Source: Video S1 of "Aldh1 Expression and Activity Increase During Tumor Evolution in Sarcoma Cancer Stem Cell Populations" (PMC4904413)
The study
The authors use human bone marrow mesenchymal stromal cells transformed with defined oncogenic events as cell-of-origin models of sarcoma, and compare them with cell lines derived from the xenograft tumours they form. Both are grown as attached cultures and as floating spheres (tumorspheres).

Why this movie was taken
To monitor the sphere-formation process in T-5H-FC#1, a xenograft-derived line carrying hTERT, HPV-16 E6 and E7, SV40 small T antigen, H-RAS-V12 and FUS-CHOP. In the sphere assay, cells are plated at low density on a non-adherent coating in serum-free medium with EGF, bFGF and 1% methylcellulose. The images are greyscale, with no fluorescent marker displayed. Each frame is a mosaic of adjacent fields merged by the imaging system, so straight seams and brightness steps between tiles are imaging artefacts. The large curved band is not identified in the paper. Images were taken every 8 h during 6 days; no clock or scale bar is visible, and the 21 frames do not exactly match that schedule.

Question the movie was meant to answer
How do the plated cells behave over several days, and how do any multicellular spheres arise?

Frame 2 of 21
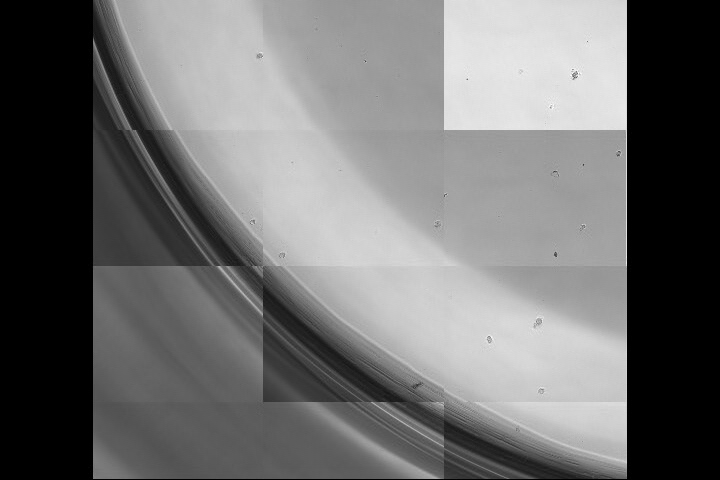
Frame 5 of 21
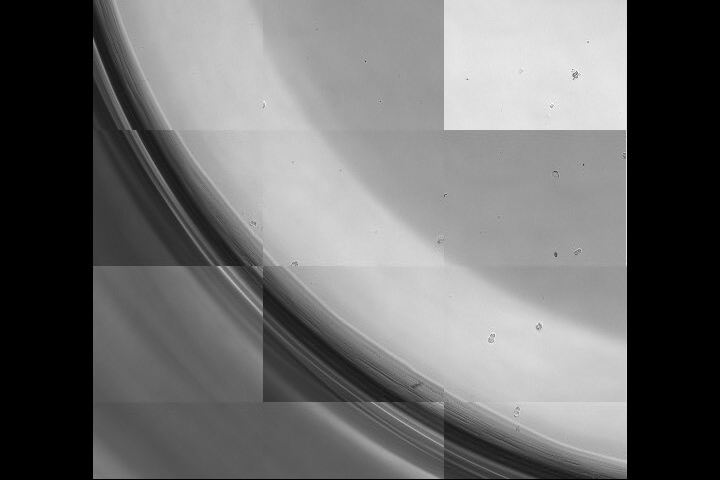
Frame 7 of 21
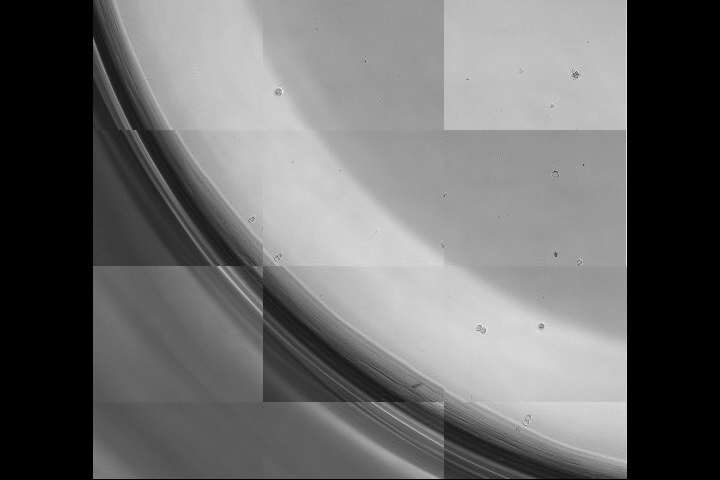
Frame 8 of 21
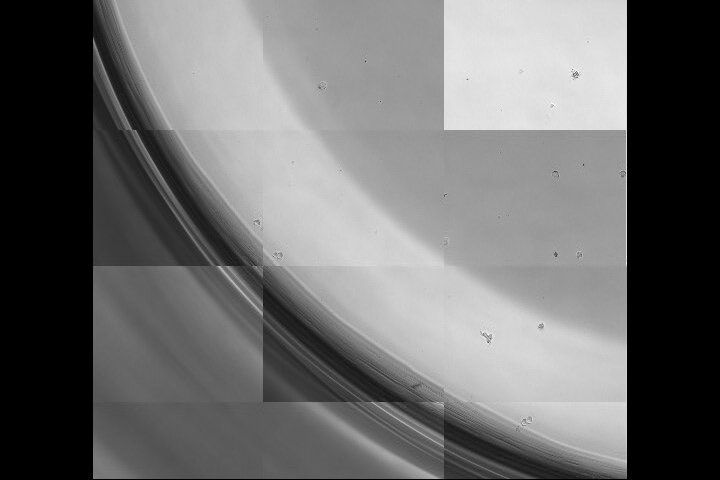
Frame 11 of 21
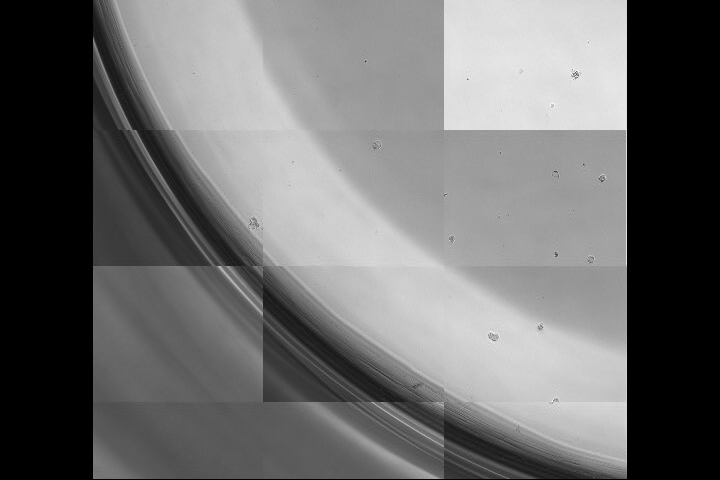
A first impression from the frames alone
Distant cells often take matching steps and reverse together, so fluctuating drift probably delivers many of the encounters. Seen: between frames 3 and 4 the middle cell and the unit beside the dark body make almost the same step, and the upper-rim cell shifts the same general way. Between frames 9 and 10 the upper-rim cell, middle cell and traveller again share a direction, as do the traveller and upper-rim cell between frames 14 and 16. From 18 to 20 the second merged cluster and the distant round cell advance the same way, and in frame 21 both turn back, the distant cell only slightly. Other intervals do not match (for example 10 to 11). Inference: an intermittent flow that changes direction (convection, plate handling or medium movement) explains matched reversals better than independent crawling. It weakens the reading of the frame 21 reversal as collective motility. If so, aggregation depends partly on how the plate is imaged.

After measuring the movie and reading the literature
Floating tumour cells only weakly move in step
Cells in a six-day sphere-forming culture sometimes shift the same way between images, but counting every tracked unit, the shared motion is only about 12% of all movement in this movie, is not significant in either companion movie, and does not account for how the two traced clusters came together.

When tumour cells are grown floating, each sphere is hoped to come from one cell. If cells drift into one another, that reading fails. The first reader saw distant cells taking matching steps and proposed that fluctuating flow delivers many encounters. The decisive controls, beads or fixed cells, do not exist for this movie, so cause is untested.

The steps are real: fixed features register to 0.05 px from frame 2 on while cells move a median of 10.5 px. Most matches the reader named are there, such as the middle cell and the one beside the dark body moving (+10,+19) and (+10,+21) in 3-4, and the turn-back in frame 21.

They weaken when every tracked unit is counted. Only 1 of 7 named intervals (14-15) is aligned across all moving units. Of 245 step pairs, 92 agree within 60 degrees, about 82 being expected, and 75 are opposed. Plain cosine is marginal (p=0.067) and no interval survives correction (p=0.22). Weighted by step size the correlation is above chance (0.213, p=0.002), under two nulls, and survives dropping 3-4 and 14-15 or any single track. The reader's cells alone give 0.328 against 0.081 for all. The shared part is about 12% of squared displacement.

It repeats significantly in 0 of 2 other movies. A common 6 px step would have been found there in at least 90% of trials, though a weaker one could be missed. S1 and S2 are not linked frame by frame. Against my reading, close pairs in S2 do agree (0.47, 27 pairs, untested), as local flow might give.

Do matched steps deliver encounters? In 0 of 2 traced S1 mergers was the last approach matched: one pair stepped oppositely, and in the other a traveller reached a nearly stationary cell. In the one traced S2 merger the approach was mostly opposed but the last step shared. Uniform drift cannot change the distance between two loose cells, though it can carry loose cells to held ones. Three mergers do not make a rule, and crawling and local eddies cannot be separated at 8 h sampling.

The paper reports aggregation despite methylcellulose and shows the first merger at 72 h, with no drift analysis in the passages and figures examined. Drift in methylcellulose and handling-induced aggregation are described for breast tumour spheres; locomotion and disturbance-driven fusion are cited for neurospheres.

Verdict: a weak shared component is probably real in this movie; that it delivers many encounters is not supported. The general concern is already known.

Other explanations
1. Fluctuating flow that delivers many encounters, whether uniform or local (about 15%). For: weighted p=0.002; 14-15 aligned in 4 of 4 moving units; near pairs in S2 agree; cells drift in methylcellulose in another assay (PMC7865010). Against: shared fraction 12%, 0 of 2 S1 mergers by matched last steps, 0 of 2 movies repeat, no S1-S2 link.

2. Coincidence plus choice of units and intervals (about 10%; it certainly contributes). For: reader's units 0.328 against 0.081 for all; best interval p=0.22; plain cosine p=0.067. Against: weighted result survives removal of 3-4 and 14-15, of any one track, and a second null.

3. Stage or mosaic error: excluded.

4. Growth-factor additions every three days: speculative. By Fig. S2 frame 11 is 72 h; 11-12 has R (-59,-2), A (-20,-26), D (-12,-1), mean cosine 0.44, p=0.05, noticed afterwards. The passages read do not say additions were made during imaging.

5. Collective motility at frame 21: undecided; three units, U moves 8 px, p=0.18.

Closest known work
Nearest: PMC7865010 (opened, keyword passages). Breast tumour spheres: visible drift even in methylcellulose, build-up at well edges, aggregation attributed to plate handling and crowding, reduced by tethering. Same: passive drift undermines clonality. Differs: cell type; no step correlation between distant cells in the passages read.
PMC3367915 (opened, keyword passages): neural spheres; cites both spontaneous locomotion and fusion when dishes are moved during observation, and measures irreversible adhesion after about 5 s contact. Differs: optical trap, no correlated drift.
PMC4904413 (source, passages): aggregation despite methylcellulose, not how cells are transported.
PMC3422298 (migration-dependent aggregation): search opening only.
Left as new: only a step-correlation measurement in one sarcoma movie, weak and not repeated.

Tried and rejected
Automatic detection against a median background was dominated by rim and tile edges; replaced by guided tracking with a montage check. Most refined points that had jumped more than 3 px were reset to hand positions. Stage drift rejected. A disturbance shared by S1 and S2 was not found. Searches for convection or stage-acceleration effects found nothing closer. S3 points are hand-placed and weaker evidence. Not possible here: beads, fixed cells, an undisturbed plate.

